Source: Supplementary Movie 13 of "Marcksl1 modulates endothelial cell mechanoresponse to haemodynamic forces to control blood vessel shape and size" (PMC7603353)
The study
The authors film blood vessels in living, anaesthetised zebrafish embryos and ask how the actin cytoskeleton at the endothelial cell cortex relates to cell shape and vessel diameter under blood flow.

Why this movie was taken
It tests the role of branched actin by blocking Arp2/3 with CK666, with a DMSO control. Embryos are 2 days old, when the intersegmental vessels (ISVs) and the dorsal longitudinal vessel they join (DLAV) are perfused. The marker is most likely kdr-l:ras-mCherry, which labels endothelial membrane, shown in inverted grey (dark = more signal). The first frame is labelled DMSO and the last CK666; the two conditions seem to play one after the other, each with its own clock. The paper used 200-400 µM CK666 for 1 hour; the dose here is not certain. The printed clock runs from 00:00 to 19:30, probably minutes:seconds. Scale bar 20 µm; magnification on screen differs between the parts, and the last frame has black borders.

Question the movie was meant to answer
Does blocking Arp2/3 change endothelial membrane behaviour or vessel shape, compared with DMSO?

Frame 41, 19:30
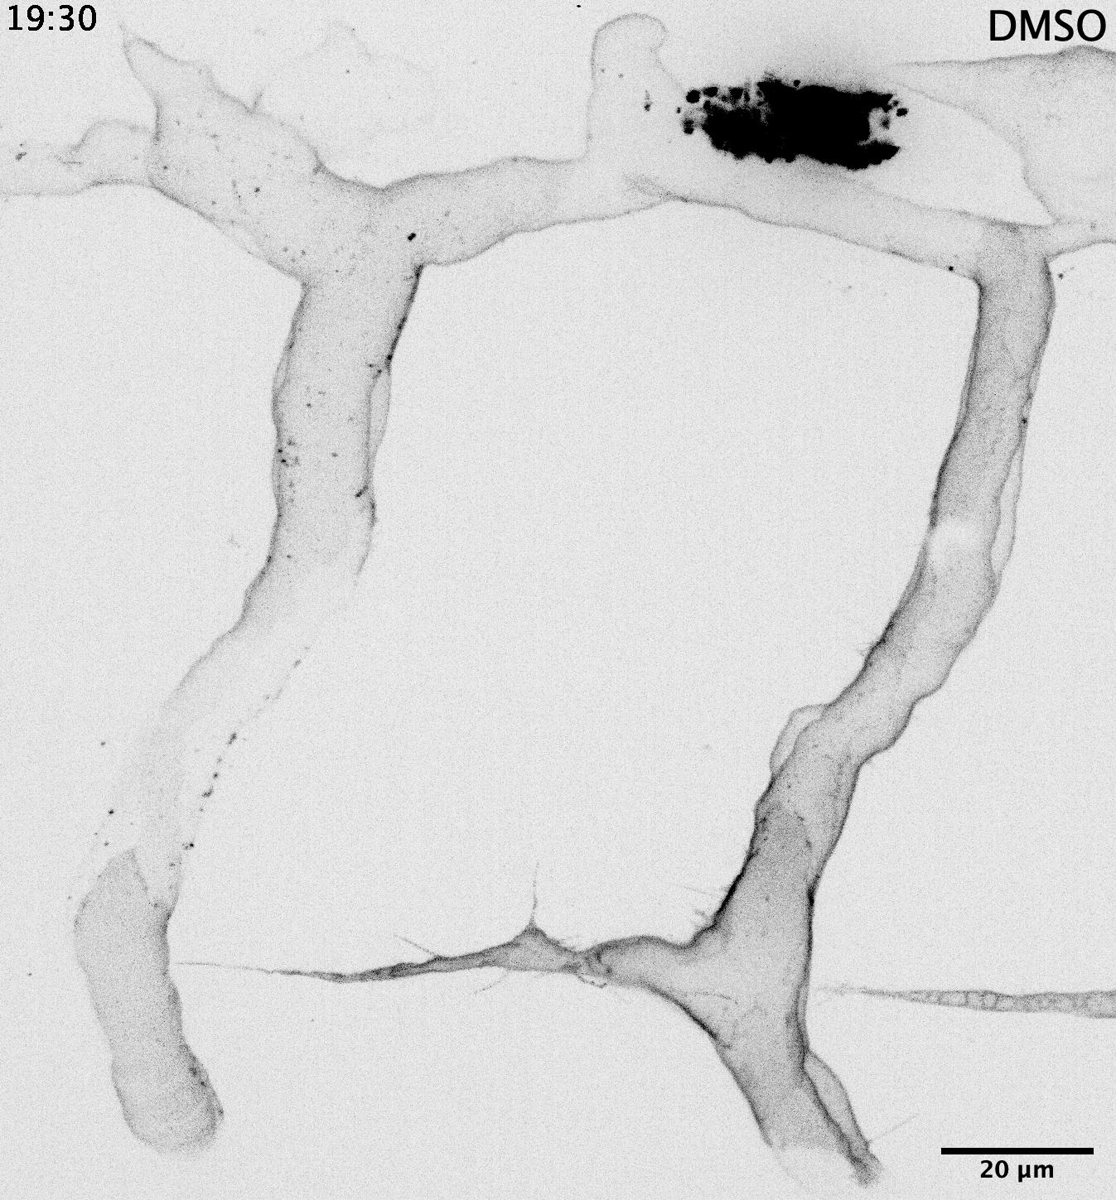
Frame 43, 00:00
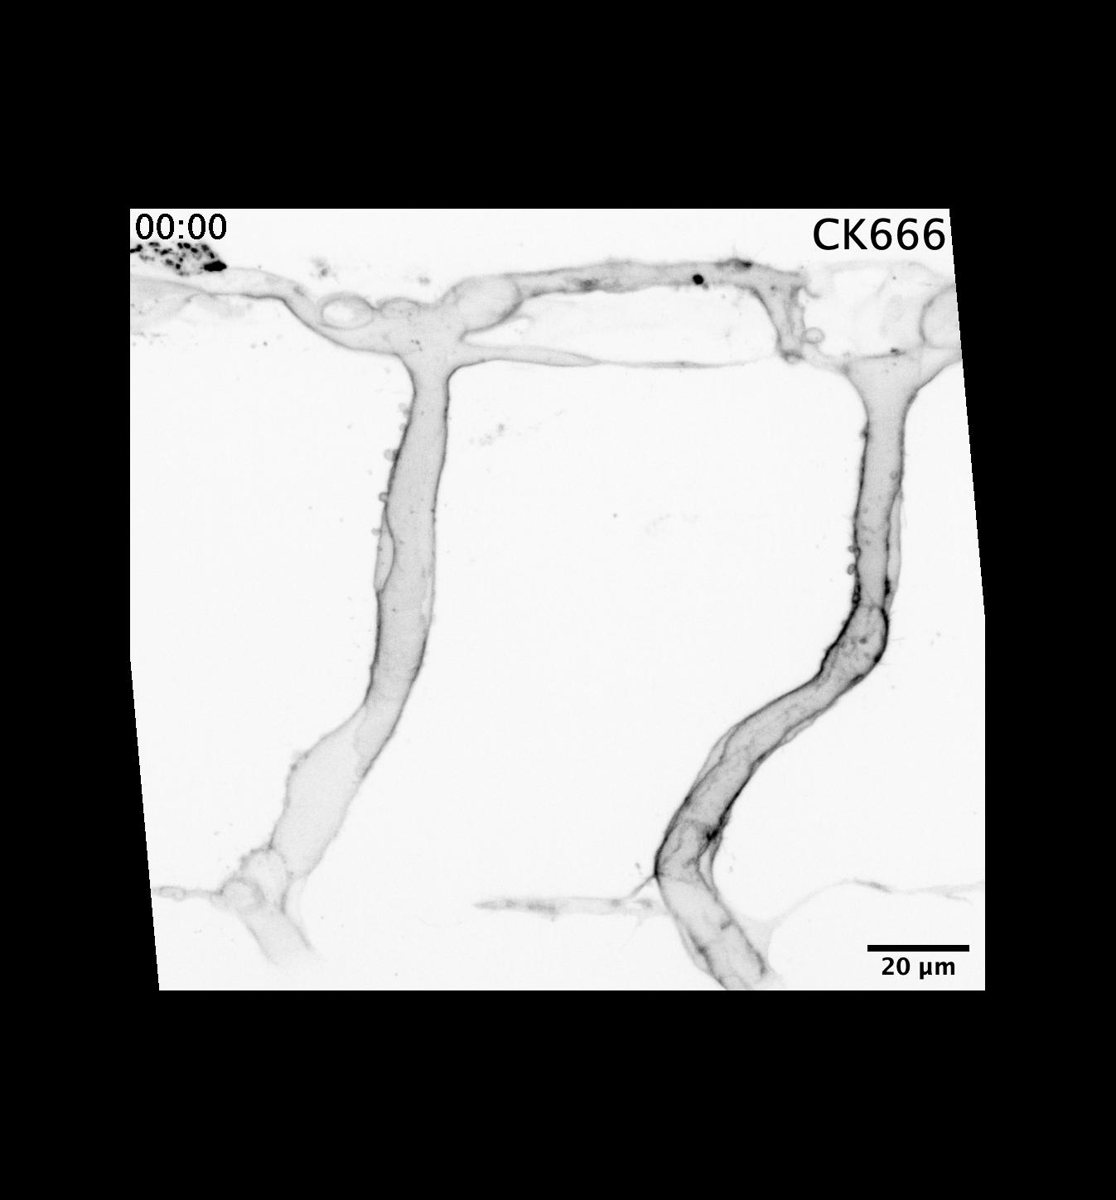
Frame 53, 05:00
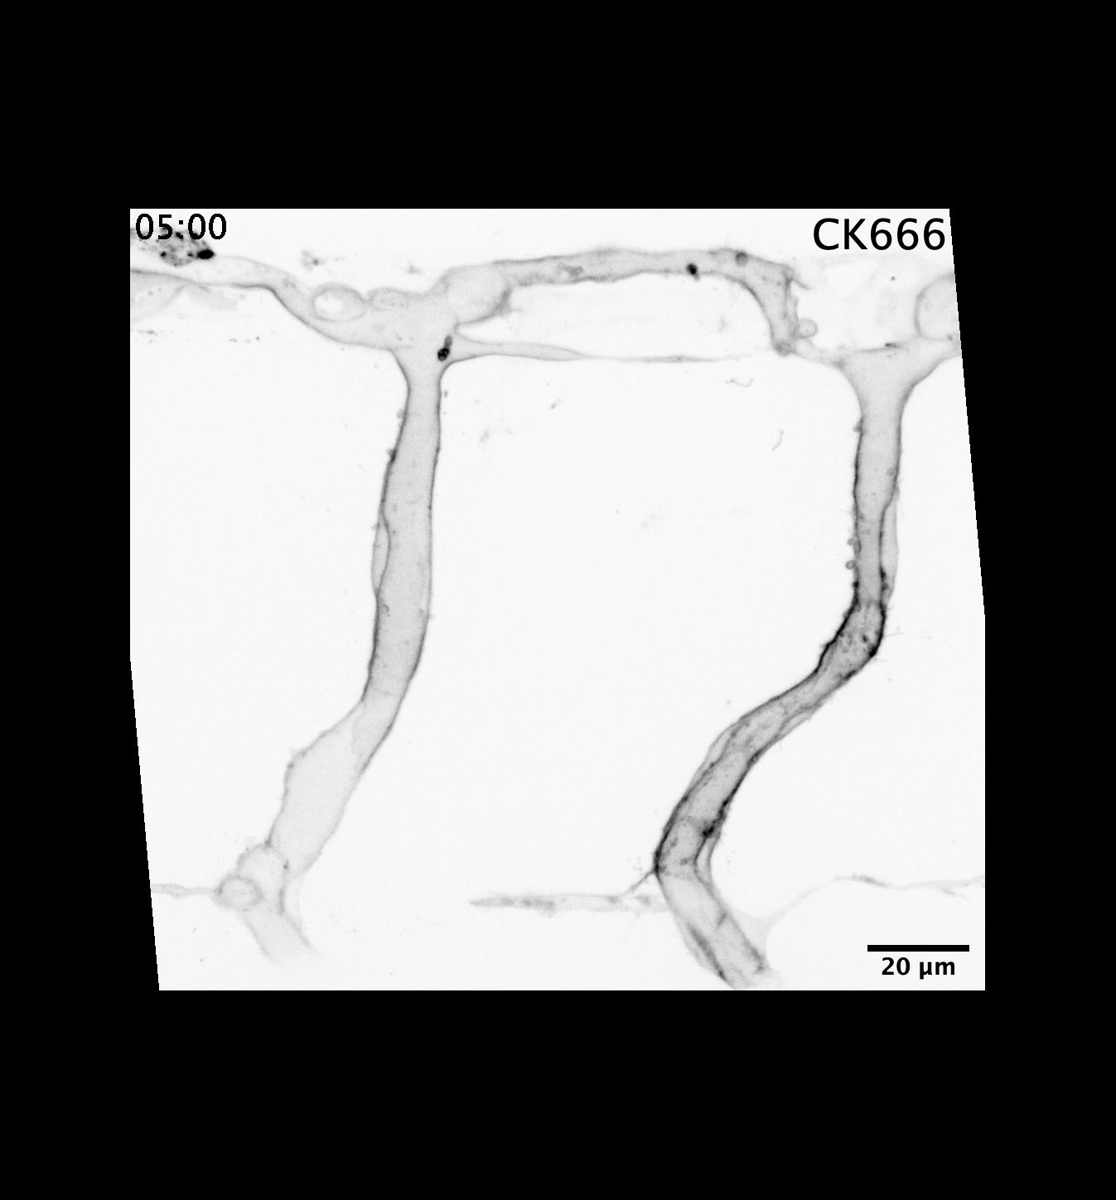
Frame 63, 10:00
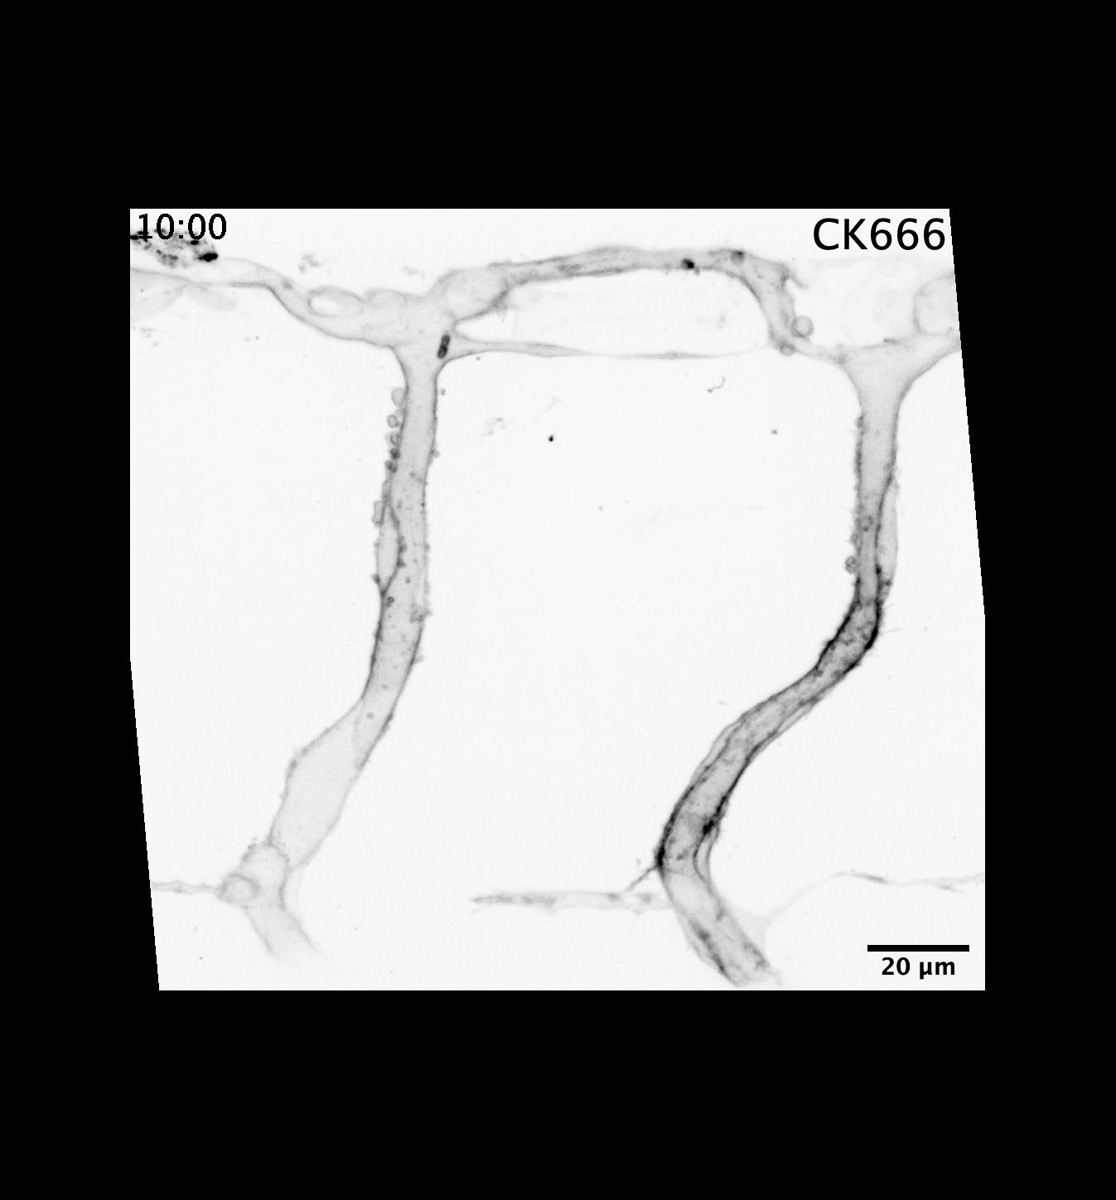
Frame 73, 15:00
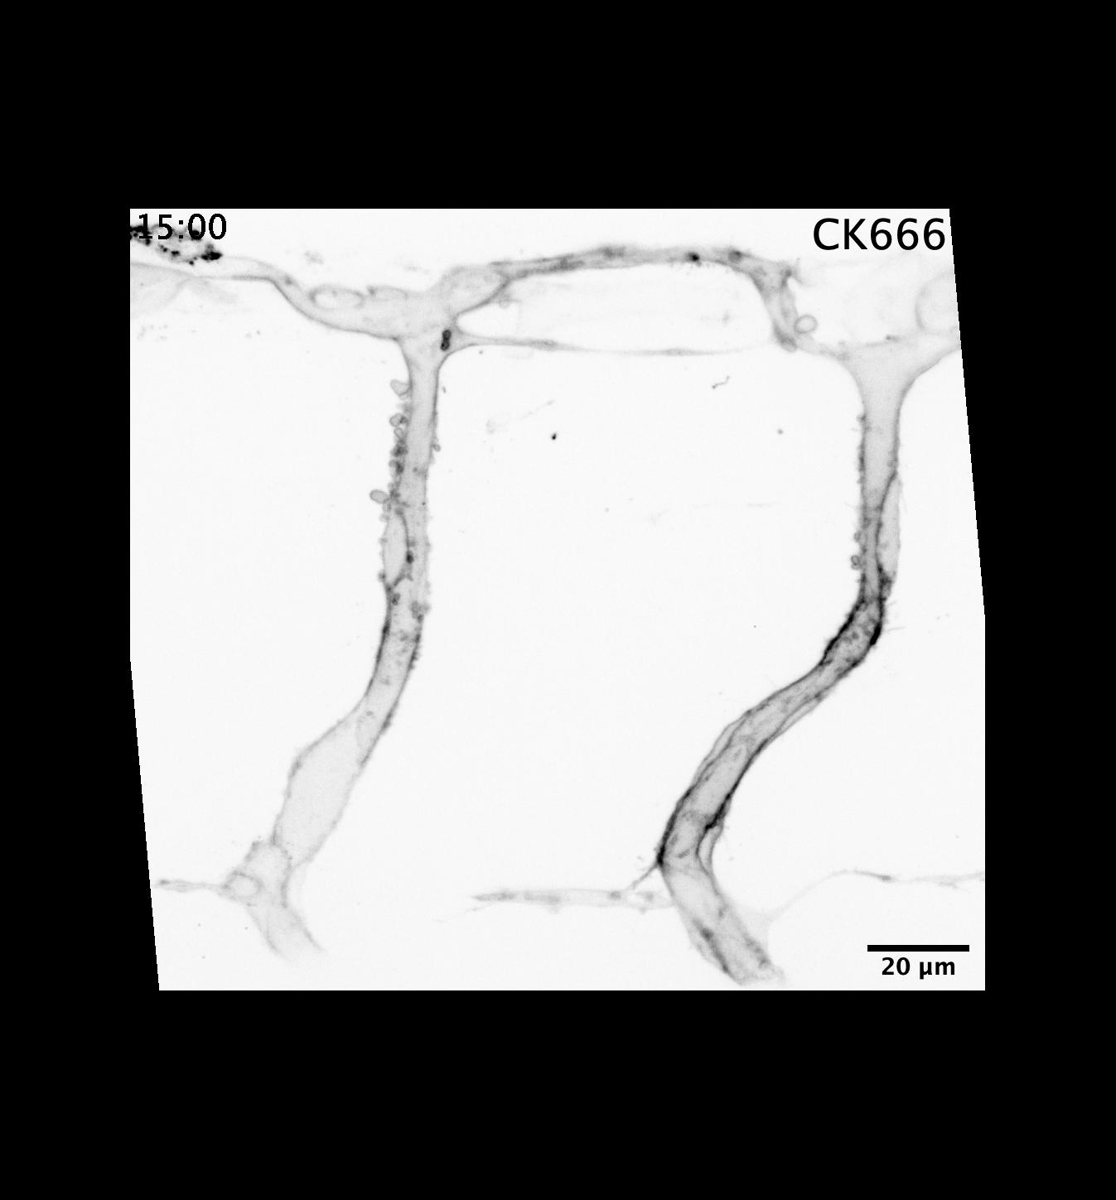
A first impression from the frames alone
Neighbouring vessels narrow in sudden, separate steps, and the order reverses in the second round. Frames show: the budding ISV narrows first at 04:00 and its neighbour at 05:00, both reopen, then the neighbour narrows first at 07:30, the budding ISV at 08:30 and the DLAV at 10:00. Each step takes about one frame interval (30 s). A single embryo-wide fall in pressure would be expected to act on all at once, and a wave from a fixed source would keep its order. Inference: each vessel may sit near a collapse threshold, with flow switching between parallel paths, or cells may contract independently. The DMSO vessels show no such steps.

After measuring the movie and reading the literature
Vessels narrow abruptly, out of step, under CK666
In the one drug-treated zebrafish embryo filmed here, two neighbouring small vessels each lost about a tenth of their width within about half a minute, at different times from each other; the cause was not tested.

The cause cannot be tested here: no flow, pressure or contractile marker was recorded, and only one CK666 embryo is available. What can be tested is the timing.

Both intersegmental vessels in that embryo narrow abruptly and mostly not together. The left vessel's bright segment falls from 11.5 to 10.5 µm at 04:00 and recovers over the next minute. The right falls from 9.6 to 8.7 µm at 05:00 and reopens at 06:00. The right then narrows for good from about 07:00 and the left again at 08:30. These steps are about 20 times the scatter of the quiet opening frames. Of the six step frames in which both vessels were free to respond, five were unshared. Later left steps are uninformative about coupling, because the right was already narrow.

The DMSO embryo shows steps of at most 3% in six of seven segments; the seventh was too faint. Wild-type vessels filmed every 15 s change by at most 2.2% in 30 s (two of two ISVs), but the DLAV there was too noisy, and one Marcksl1-overexpressing vessel made a single 5% step.

The first account needs correcting. The right vessel's second narrowing starts in its middle and ventral part at 06:30-07:00, reaching the dorsal part later. The DLAV narrows at 10:00, but the left vessel narrows again in the same frames, so that step is shared. The left also partly reopens at 16:00.

Buds and puncta increase, by eye, as the tube shrinks, and the pale ventral cell of the left vessel hardly responds at 04:00. Local contraction or yielding fits at about 40%. Branch-by-branch loss of flow is almost level at 38%: a bright body lodges at the left junction from 01:30, and another appears in the right vessel just as its lasting narrowing begins. Yet the left reopened with its body in place. A shared pressure fall fits the second round but not the first. Flow switching predicts reciprocal change, seen once.

The order reversal rests on two rounds in one embryo and would occur half the time by chance.

The paper already reports that CK666 deregulates vessel diameter; Fig. 9b shows blebs from another embryo. What is left as new is the abrupt, unsynchronised timing, which I did not find in the passages read or in the searches. The nearest other papers opened concern actomyosin-driven constriction and red-cell occlusion. More CK666 embryos with a lumen tracer, blood-cell tracking and heart rate would decide.

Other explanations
1. Branch-by-branch loss of flow or pressure, with wall recoil and surplus membrane: about 38%. For: a bright body lodges at the left junction from frame 46; another appears in the right ISV at frame 56 only, just as its second narrowing starts; narrowing lasts. Against: left reopens at 52-53 with the body still there; 2.5 min pass before its first step; flow unseen.
2. Embryo-wide decline with different vessel thresholds: about 14%. For: everything ends narrower; shared shrinkage from 63-64; the second round alone fits it. Against: first round, where each vessel is narrow while the other is open or recovering.
3. Flow switching between parallel paths, the reader's idea: about 5%. Reciprocal change at 1 of 6 informative frames; lag-0 correlation -0.17.
4. Imaging or registration artefact: about 3%.
Order reversal: two rounds, one embryo; expected half the time by chance if vessels are independent. No mechanism can be read from it.

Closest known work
Nearest, opened in passages: PMC7603353 (source): same movie and the general effect, 'deregulation of vessel diameter'; Marcksl1 overexpression gives fluctuating diameter. Left as new: the timing only, i.e. abrupt steps unshared between neighbours in one embryo. PMC12848307 (opened in passages): circumferential actomyosin drives ISV constriction, with a simulated lag of about 2.5 min; no abrupt reversible steps in the passages, no CK666 passage returned. PMC5747476 (opened in passages): transient red-cell occlusion and flow feedback in the same vessels; no wall narrowing in passages. Abstract only: PMC11564304, oscillatory contractile forces in the DLAV during lumen formation; PMC11412691, arpin loss raises endothelial contractility independently of Arp2/3.

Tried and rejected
Whole-field drift, frame repeats, tissue jerks: do not explain the steps. A small-spot motion box failed to register and was ignored. Texture-change flow proxy: rose in the left ISV and not in the right, not interpretable. First DLAV kymograph missed the arch; a first arch-width mask failed and was redone. Bright-body pixel count in the right ISV is confounded by dark walls. Reciprocal left-right coupling: one frame only. Other movies too slow, too noisy or unmeasured for 30 s steps, as listed.

